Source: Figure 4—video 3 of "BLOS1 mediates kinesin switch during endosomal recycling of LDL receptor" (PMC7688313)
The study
The authors ask how the low-density lipoprotein receptor (LDLR), which takes up LDL and can be returned to the plasma membrane, is moved inside liver cells. They use knockout mice, primary mouse hepatocytes and the human liver cell line Hep G2, and examine the protein BLOS1 and kinesin motors that move along microtubules.

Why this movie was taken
It belongs to the part examining LDLR and recycling endosomes in Hep G2 cells. The cells were transfected with LDLR-GFP (green, the receptor) and Rab11A-Scarlet (red, a recycling endosome marker); overlap of the two appears yellow. No knockdown or mutant motor is mentioned for this movie. Single panel, two-colour live-cell fluorescence imaging, one frame every 0.54 s; the printed clock (min:s) runs from 00:00 to 02:58. Scale bar 10 µm. The caption says arrows were added by the authors to mark some structures.

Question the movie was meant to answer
Where are the LDLR and Rab11A signals relative to each other in a living cell, and how do the labelled structures behave over time?

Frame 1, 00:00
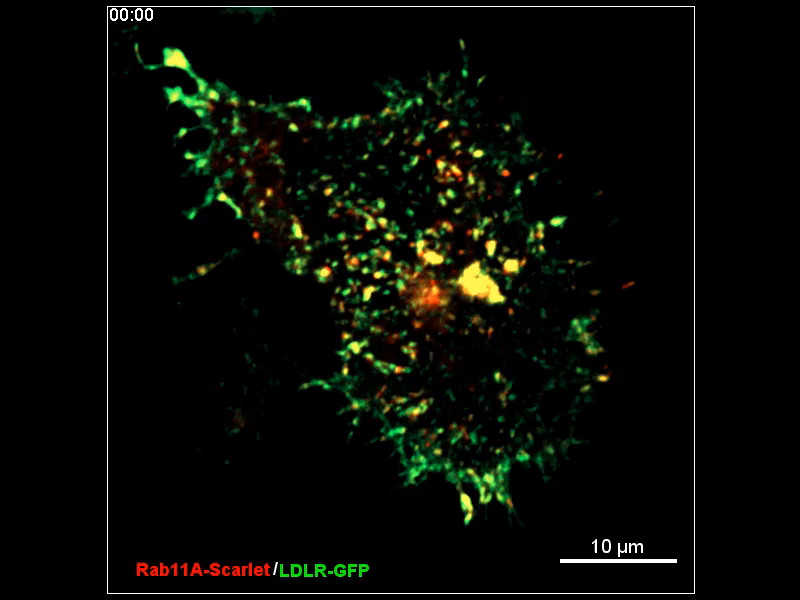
Hep G2 cells, like the hepatocytes they model, clear LDL by binding it to LDLR at the plasma membrane and internalising the pair through clathrin-coated pits. In the acidic early endosome LDL is released; the cargo goes on to lysosomes, while the receptor is sorted into tubules and vesicles that return it to the surface, either directly or through Rab11A-positive recycling endosomes. Rab11A recruits effectors and motors, and these carriers generally travel outward on microtubules by kinesin and inward by dynein. The movie asks how much LDLR sits in Rab11A compartments and whether the two move together.

At the start this cell holds LDLR throughout the route. The receptor outlines the ruffled margin and fine protrusions, as expected for a surface pool, and fills many small puncta in the cytoplasm. A subset of these also carries Rab11A, so part of the internal receptor probably lies in recycling endosomes. A diffuse Rab11A-rich cluster with little LDLR near the cell centre may be the pericentriolar recycling compartment. Beside it, large bodies strong in both markers could be clustered endosomes or overexpression aggregates; their saturated signal cannot separate these. Double-labelled swellings also occupy protrusion tips. Direction of traffic cannot be read from one frame.

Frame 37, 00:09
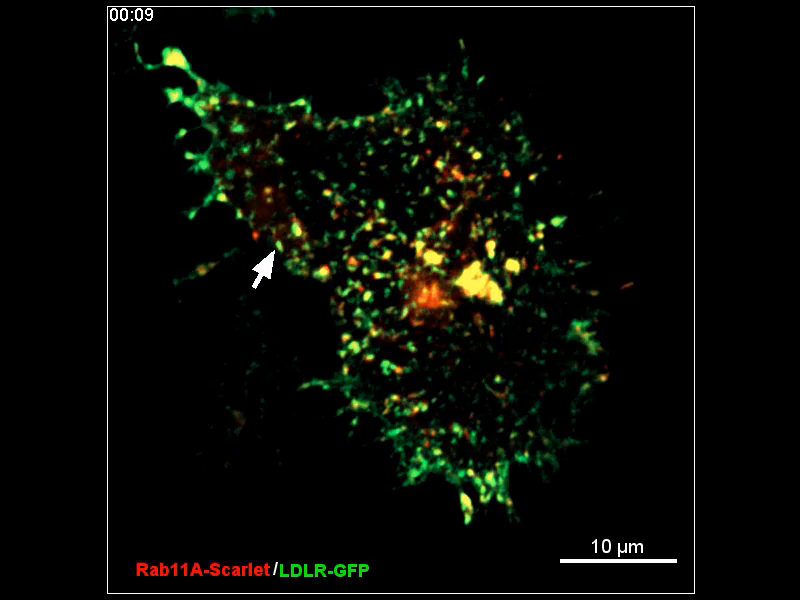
An elongated carrier rich in LDLR, marked by the arrow from 00:02, travels some 7 µm from the base of the large protrusion toward the cell body, following the cell edge. It runs at about 1 µm/s, nearly stops around 00:05 to 00:06, then bends and resumes. That speed and persistence imply motor transport on microtubules, since a vesicle this size would diffuse without a lasting direction. Inward travel suggests dynein if plus ends face the periphery, but neither motors nor microtubules are labelled. The pause could be a tug-of-war between motors, an obstacle or a change of track.

The carrier also changes composition at the bend. Rab11A and LDLR are similarly bright on it at 00:04 to 00:05; by 00:07 a Rab11A-bearing fragment has separated and lags behind, and the carrier runs on with about a third less Rab11A but undiminished LDLR. A Rab11A domain may have split off, or two endosomes may simply have stopped overlapping. The central Rab11A cluster and large double-labelled bodies stay put, as expected of hubs or aggregates rather than carriers.

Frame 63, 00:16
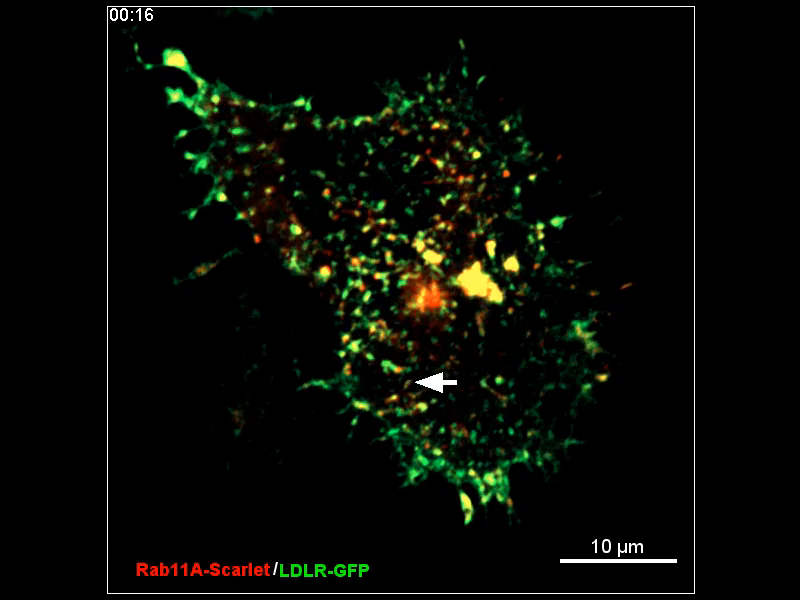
A slender carrier holding both LDLR and Rab11A now leaves the edge of the central Rab11A cluster and runs outward, the direction expected of a recycling endosome returning receptor to the surface. A double-labelled membrane projects from the cluster's edge at 00:14; at 00:15 a similar carrier lies about 3 µm from the cluster's centre, and by 00:16 it is about 7.5 µm away. That is close to 3 µm/s, far too fast for diffusion and fast even for kinesin in cells. If the cluster marks the microtubule-organising centre, a kinesin is the likely motor; in other cells KIF13A associates with Rab11A recycling endosomes and supports delivery from them to the plasma membrane (PMC9081326). The departure rests on a single 0.54 s step, and delivery to the membrane is not seen.

The earlier LDLR-rich carrier continues inward a further 2 to 3 µm until about 00:12, then can no longer be distinguished among the endosomes at the protrusion base. It may have docked, fused or left the focal plane. The central cluster stays in place while its internal pattern shifts, consistent with a dynamic hub.

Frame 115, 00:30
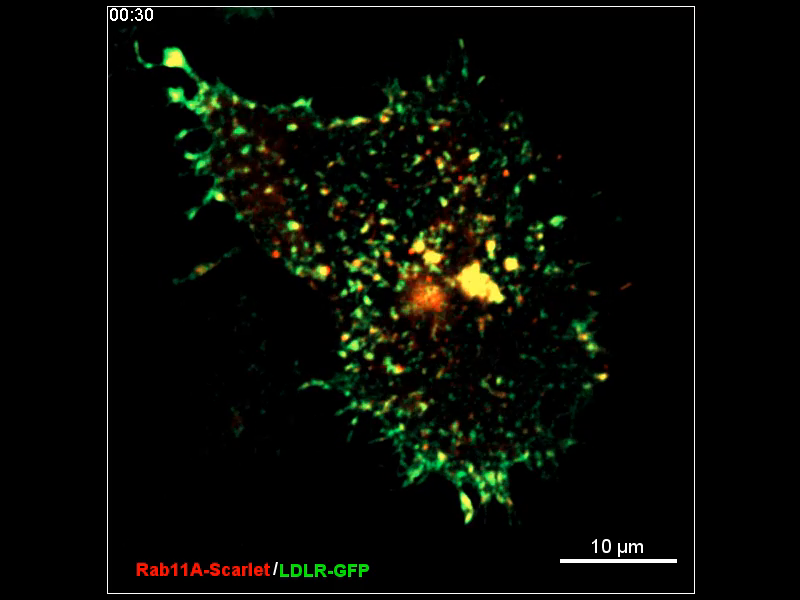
Some Rab11A membranes move far more slowly than the earlier carriers and may be sorted as they go. A Rab11A-rich spot at the cell edge, by the base of the large protrusion, holds still until 00:16, then creeps about 2 µm toward the cell body until 00:28, near 0.16 µm/s, and stops. The steady, one-way advance argues against free diffusion. It could be pulled by dynein against a load or resistance, or by myosin V, which binds Rab11 in other cells (PMC5021521), on cortical actin; inward flow of the cortex could also carry it.

A tail bearing LDLR as well as Rab11A stretches behind the spot, back toward the protrusion, and reaches 2 to 3 µm by 00:25. By 00:27 only a small separate spot remains about 1.5 µm behind, and the Rab11A-rich body has rounded up with little receptor signal. This resembles a tubule drawn out and cut, leaving receptor and Rab11A on different membranes, although a second LDLR-bearing endosome sliding along the edge would look alike, and no thinning neck is resolved.

The outward carrier can no longer be followed, so its delivery to the surface remains unproven. Most double-labelled endosomes only shift locally, probably tethered or between runs. The central Rab11A cluster stays anchored while streaks and spots around it come and go.

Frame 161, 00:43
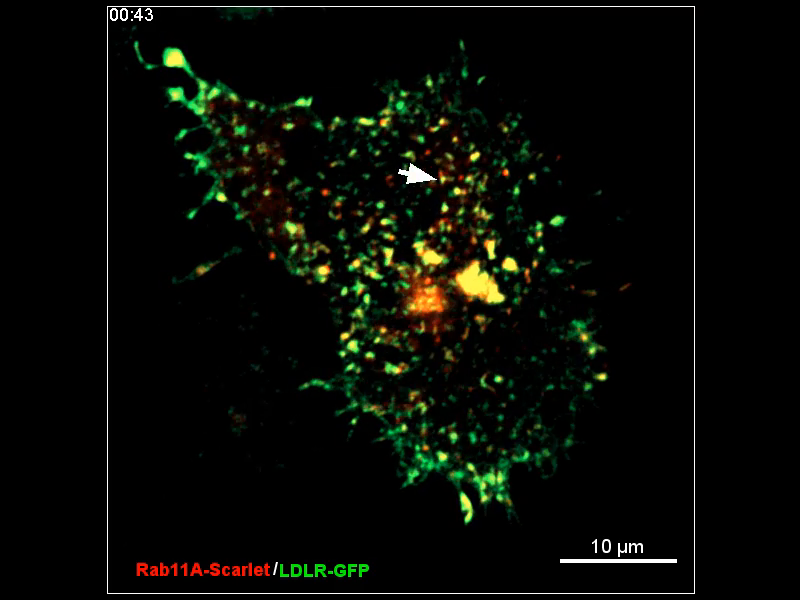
A double-labelled carrier now moves toward the cell centre, so endosomes holding both LDLR and Rab11A do not travel only outward. The arrowed endosome holds still roughly 12 µm from the central Rab11A cluster until 00:40, then steps about 1.7 µm toward it by 00:43, near 0.6 µm/s with short stops. This favours active transport, probably by dynein if the cluster marks the microtubule-organising centre, although opposing motors may slow it. It may be bringing receptor to the recycling hub before export, or simply shuttling back and forth.

A faster run skirts the large double-labelled body on its peripheral side. A slender Rab11A-rich tubule, with LDLR mainly at its leading end, covers about 7 µm between 00:39 and 00:42, roughly 2 µm/s, bending as it goes, as expected of a membrane pulled along a curved microtubule. By 00:43 it has halted against a compact Rab11A-rich endosome, where it may have docked. Its distance from the cluster changes little, so neither kinesin nor dynein can be assigned.

The Rab11A-rich spot at the cell edge has stalled, moving only a few tenths of a micrometre since 00:30; this makes steady cortical flow a less likely explanation for its earlier creep.

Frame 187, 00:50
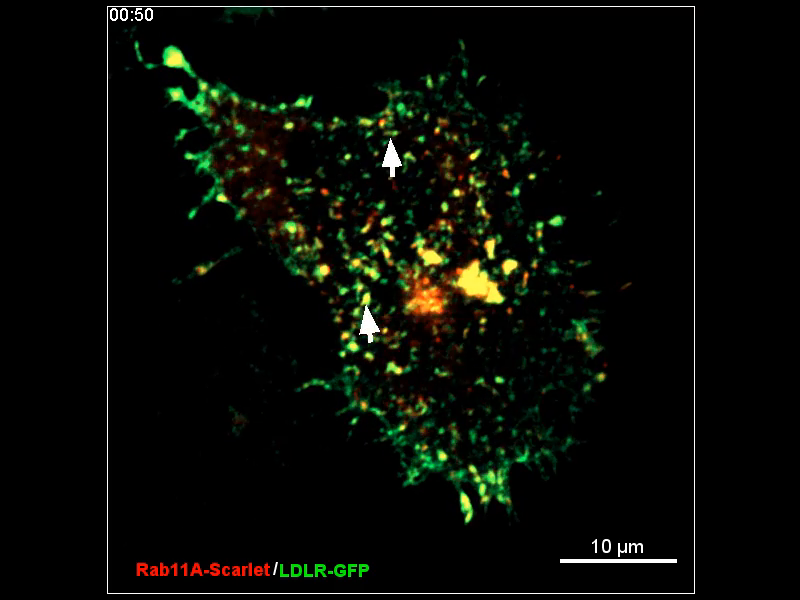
A second Rab11A carrier leaves the edge of the central cluster, after the one at 00:15, which strengthens the case for its role as an export hub. An arrowed carrier lies against the cluster at 00:47, is about 2.4 µm away toward the nearer cell margin by 00:49, and a further 1 µm or so by 00:50. This speed, 1 to 2 µm/s, again implies a microtubule motor, probably a kinesin. It ends among LDLR-rich endosomes, where a compact double-labelled spot lies at the arrow. It may have docked or fused there, but crowding leaves its identity, and whether it brought receptor from the hub, uncertain.

A second, thin double-labelled carrier lies beneath the concave margin between the large protrusion and the cell body. It slides about 2 µm between 00:48 and 00:50, mainly along that margin rather than toward it, without visible delivery. The earlier inward carrier adds about 1.3 µm by 00:44 before being lost in the crowd.

The stalled Rab11A spot at the cell edge shifts some 0.4 µm toward the cell body and fades between 00:45 and 00:46; fusion with the membrane, rapid departure or a focus change could explain this.

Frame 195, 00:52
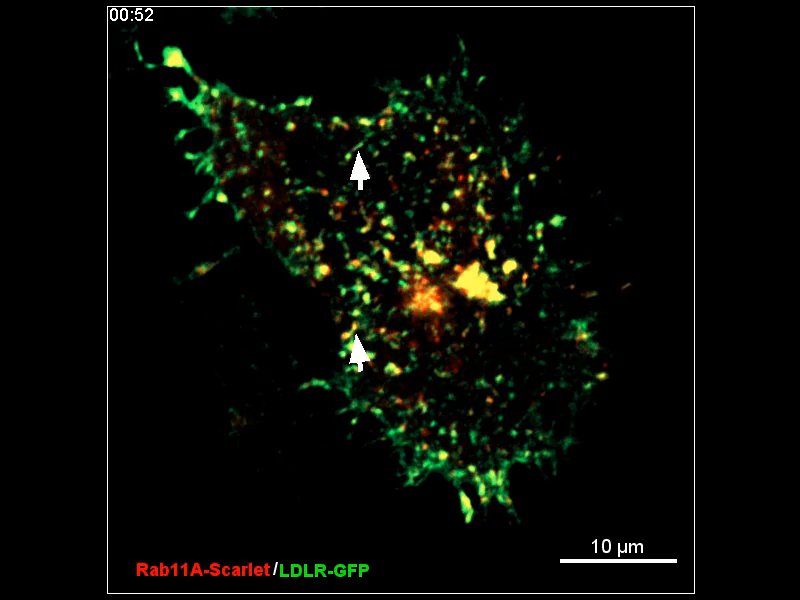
The Rab11A carrier from the central cluster was probably only passing through the crowd of LDLR-rich endosomes. The compact double-labelled spot at its previous position stays behind, while a slender carrier with both Rab11A and LDLR emerges beside it and runs about 2.6 µm toward the nearby cell margin, at roughly 1.2 µm/s. This corrects the docking or fusion suggested at 00:50: the two probably overlapped briefly. The visible LDLR supports a role in receptor export, although the carrier could have gained its receptor on the way. It now lies against other endosomes just inside the edge, with no visible fusion with the membrane.

The thin carrier beneath the concave margin also keeps running, about 3 µm at roughly 1.5 µm/s, first along the margin and then slightly inward. Its long axis follows its path, as expected for a membrane pulled along a microtubule. Recycling carriers thus appear to patrol the periphery as well as head straight for it.

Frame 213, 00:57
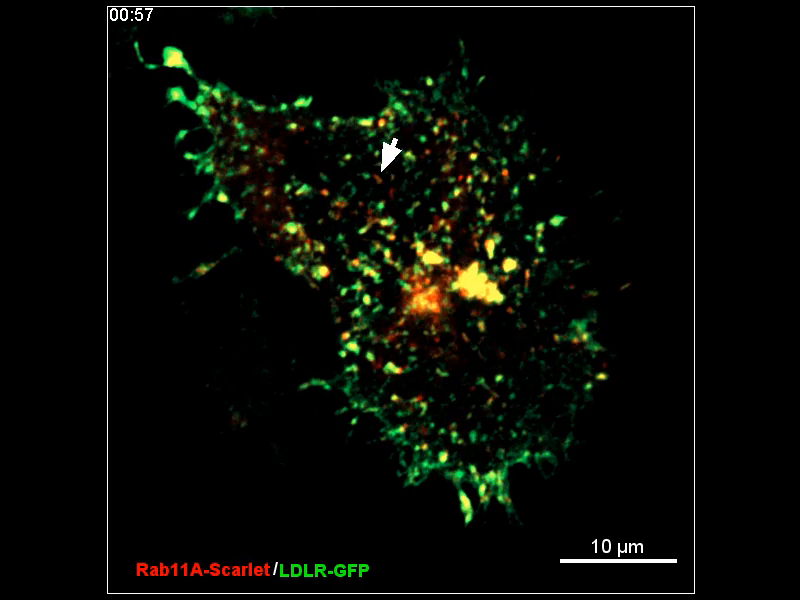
Traffic beneath the concave margin is now inward, and the two carriers there pass within about 1 µm of each other before taking diverging tracks. A slender Rab11A-rich carrier with modest LDLR signal appears just inside the margin at 00:52 and heads for the cell interior at roughly 2 µm/s, covering about 4 µm by 00:55. It then halts against an LDLR-rich endosome until about 00:56 and leaves that endosome behind as it adds nearly 1 µm along a similar line. A fast run, a stall and renewed movement in the same direction suggest a motor, probably dynein, briefly blocked, opposed or held by this contact. It is still some 11 µm from the central cluster, so return to the hub is not shown.

The thin LDLR-richer carrier keeps running obliquely away from the margin, about 3.6 µm toward the protrusion base by 00:55, then is lost near LDLR-rich endosomes. This weakens the idea that it patrols the periphery. The hub-derived carrier adds about 1 µm, then becomes indistinguishable among endosomes at the edge; delivery remains unproven.

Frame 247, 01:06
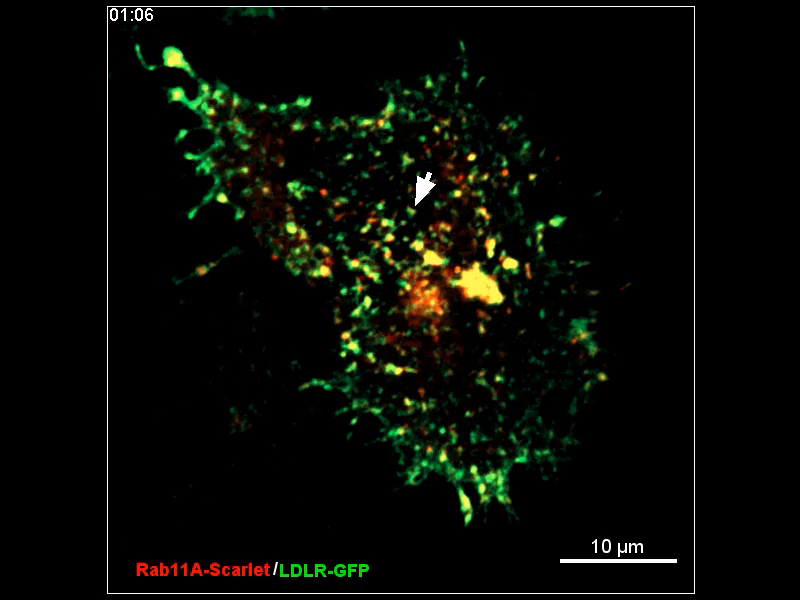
The Rab11A-rich carrier that stalled beneath the concave margin resumes its inward trip, now in clear stop-and-go form, slowing or stopping where it meets other endosomes. It carries both Rab11A and LDLR as it creeps about 1.8 µm toward the central cluster from 00:57 to 01:01, roughly 0.4 µm/s. From 00:59 it lies against a Rab11A-rich streak with little LDLR, then leaves that streak behind at 01:02. It runs about 2.5 µm in some 2 s, near 1.3 µm/s, and by 01:03 is halted. Slow creep, burst and arrest along one general course suggest one carrier, probably pulled by dynein, limited by contacts, opposing kinesins or detachment from the track. It has ended roughly 8 µm from the cluster, so return to the hub remains plausible but unproven.

The new halt is against a compact LDLR-rich endosome that was already there, so the greater LDLR at the arrow from 01:03 to 01:06 belongs mainly to this neighbour. Meeting and parting in this way resembles the kiss-and-run by which Rab11 vesicles exchange cargo with sorting endosomes in other systems (PMC9359993), but no transfer is shown here and simple overlap fits equally well. The central cluster stays anchored.

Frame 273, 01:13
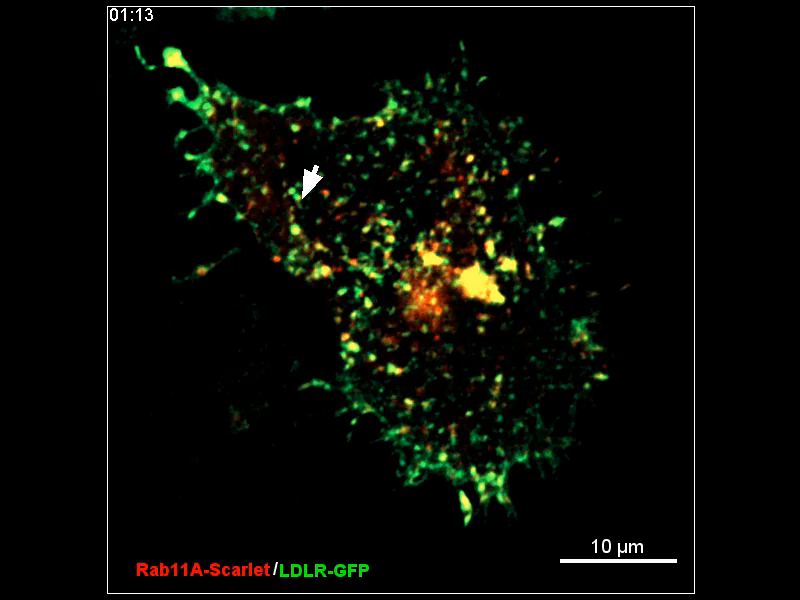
The carrier that halted on its inward trip appears to part from its LDLR-rich partner and run back toward the periphery, so the docking at 01:03 to 01:06 was at most transient. The pair barely shifts until 01:07; by 01:08 a Rab11A-rich streak has moved off while the LDLR-rich endosome stays in place. The streak then travels roughly 10 µm to the base of the large protrusion by about 01:12, at 2 µm/s or slightly faster. Its course is partly sideways, but takes it from about 8 to nearly 14 µm from the central Rab11A cluster. A reversal after a stall suggests that one endosome carries opposing motors, with a kinesin probably taking over from dynein, although a switch onto an oppositely oriented microtubule is also possible.

In open stretches the runner is rich in Rab11A with weak LDLR; stronger LDLR shows mainly where it crosses LDLR-bearing endosomes, so a receptor load is not established. It also passes a stationary Rab11A-rich spot near 01:11, so its continuity is not certain. By 01:13 the arrowed signal lies about 1 µm back along the path, beside LDLR-rich endosomes. This could be a brief reversal or overlap with a neighbour; fusion is not seen.

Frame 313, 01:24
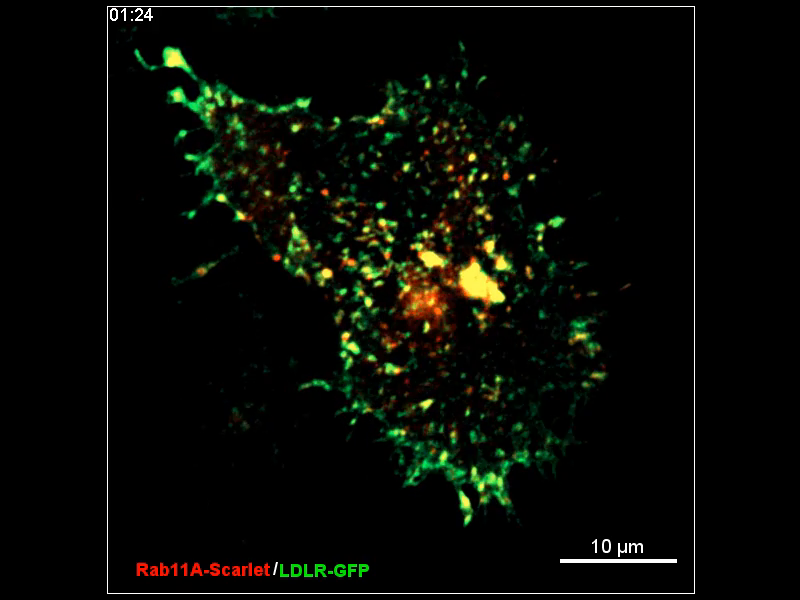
An endosome leaves the protrusion base inward, but it is probably not the Rab11A-rich runner that arrived there. The new carrier is slender and LDLR-rich with little visible Rab11A, the opposite composition, so an exchange of carriers in the crowd is likelier than a reversal, unless the runner lost its Rab11A signal there. It moves about 1 µm from the protrusion base by 01:15, then close to 2 µm by 01:16 and about 1 µm more by 01:18. The whole run covers some 4 µm and takes it from nearly 14 to about 10 µm from the central cluster. The steady direction and mid-run burst suggest dynein, if plus ends face the periphery. Receptor can therefore be carried inward on membrane holding little Rab11A, perhaps early-endosomal.

After 01:18 it cannot be told from the LDLR-bearing and double-labelled endosomes between protrusion and cluster, and fusion is not shown. A double-labelled spot lies just outside the cluster's lower edge from about 01:17 to 01:24, perhaps receptor held at the hub, but its arrival is unresolved.

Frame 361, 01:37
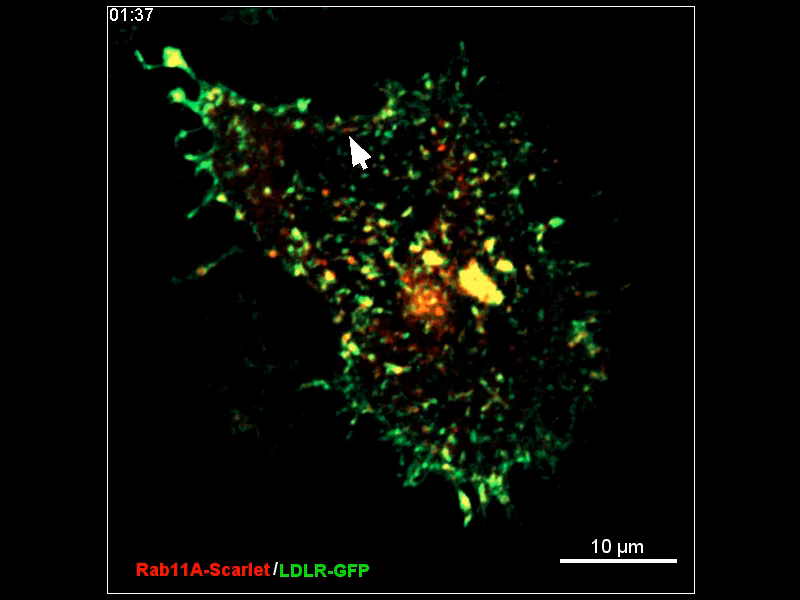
Long-range transport resumes within the large protrusion and then passes beneath the concave cell margin. A slender carrier with both Rab11A and LDLR is picked out near the protrusion base at 01:35 and can be followed without a break to 01:37, when it is a thin, Rab11A-richer streak with weaker LDLR under the margin toward the main cell body. It covers about 6 µm in 2 s, close to 3 µm/s, among the fastest runs so far and clearly motor-driven. On the way it passes double-labelled endosomes at the margin without stopping, which also changes its apparent LDLR signal. Its long axis swings nearly parallel to the margin, as expected of a membrane following a curved microtubule. It ends about 2 µm closer to the central cluster, which favours dynein, but the course is mostly sideways, so track polarity and motor remain uncertain.

Before this, most endosomes only shift locally, and the Rab11A cluster stays anchored. The double-labelled spot at its lower edge has faded to a faint remnant by 01:37, so any receptor held there was probably a passing load, although a focus change could also explain its loss.

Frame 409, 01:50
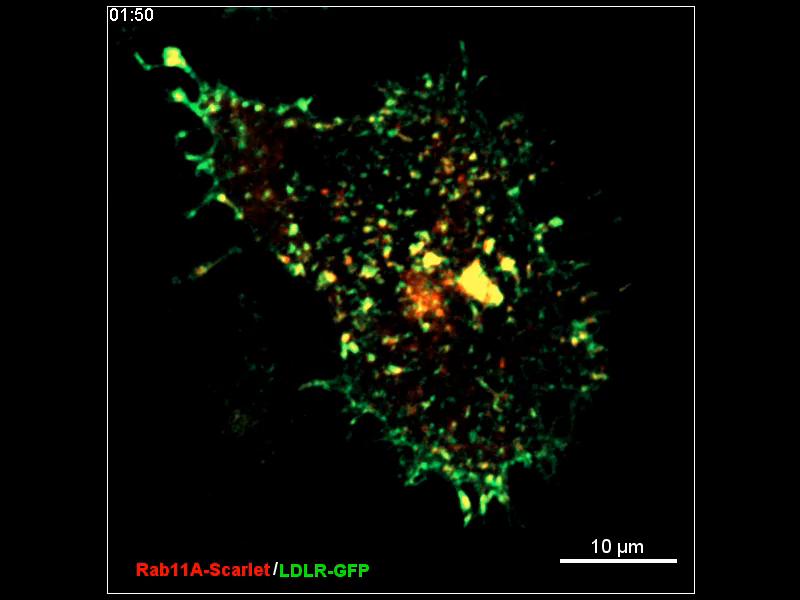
The carrier beneath the concave margin keeps running and then stalls. The arrowed streak, slender and carrying Rab11A with a modest LDLR signal, advances nearly 5 µm between 01:37 and 01:39, a little over 2 µm/s, then shifts only about 0.5 µm and stops. It comes about 2 µm closer to the central Rab11A cluster but remains some 13 µm away, so return to the hub is not shown. The same streak stays almost in place until 01:50, its outer end coming to touch an LDLR-rich endosome. It has therefore been tethered, blocked or released from its motor for about 10 s rather than used up by fusion.

An endosome at the cell edge by the base of the large protrusion does the opposite. It holds Rab11A mainly on its leading side and LDLR on its trailing side, keeps still until about 01:48, and then slides roughly 1 µm along the edge toward the cell body by 01:50. It can be followed throughout, so a paused endosome has re-engaged transport. The central cluster stays anchored.

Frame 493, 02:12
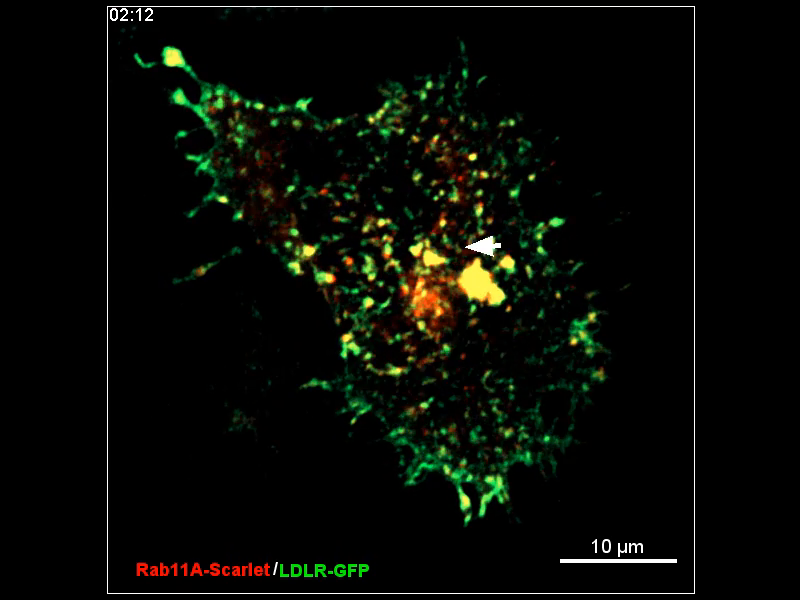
Most labelled endosomes spend this interval in place, so motor-driven runs are brief episodes between long pauses, probably while membranes are tethered or their motors disengaged. Two Rab11A-rich spots, one above and one beside the central cluster, hold position for the full 22 s.

Two moving or stalled carriers instead meet larger double-labelled endosomes. The endosome sliding along the cell edge reaches a bright one at the protrusion base by 01:51; its Rab11A shows on the far side at 01:52 and is not distinct by 01:53, so it may have fused, slipped past or left focus. At the stalled carrier beneath the concave margin, an LDLR-bearing membrane arrives at 01:51, and from 01:53 a much brighter double-labelled endosome lies there, with a Rab11A-bearing strand attached for about 10 s. The carrier may have docked or fused with it, or a larger endosome may have entered the focal plane over it.

A double-labelled endosome at the protrusion base appears by 02:08 and is prominent by 02:09 to 02:12, through clustering, fusion or a focus change. The cluster stays anchored. A double-labelled spot is again seen at its lower edge in most frames, which weakens my 01:37 reading of a passing load. The new arrow marks faint Rab11A-rich membrane about 5 µm from the cluster, whose direction is not yet known.

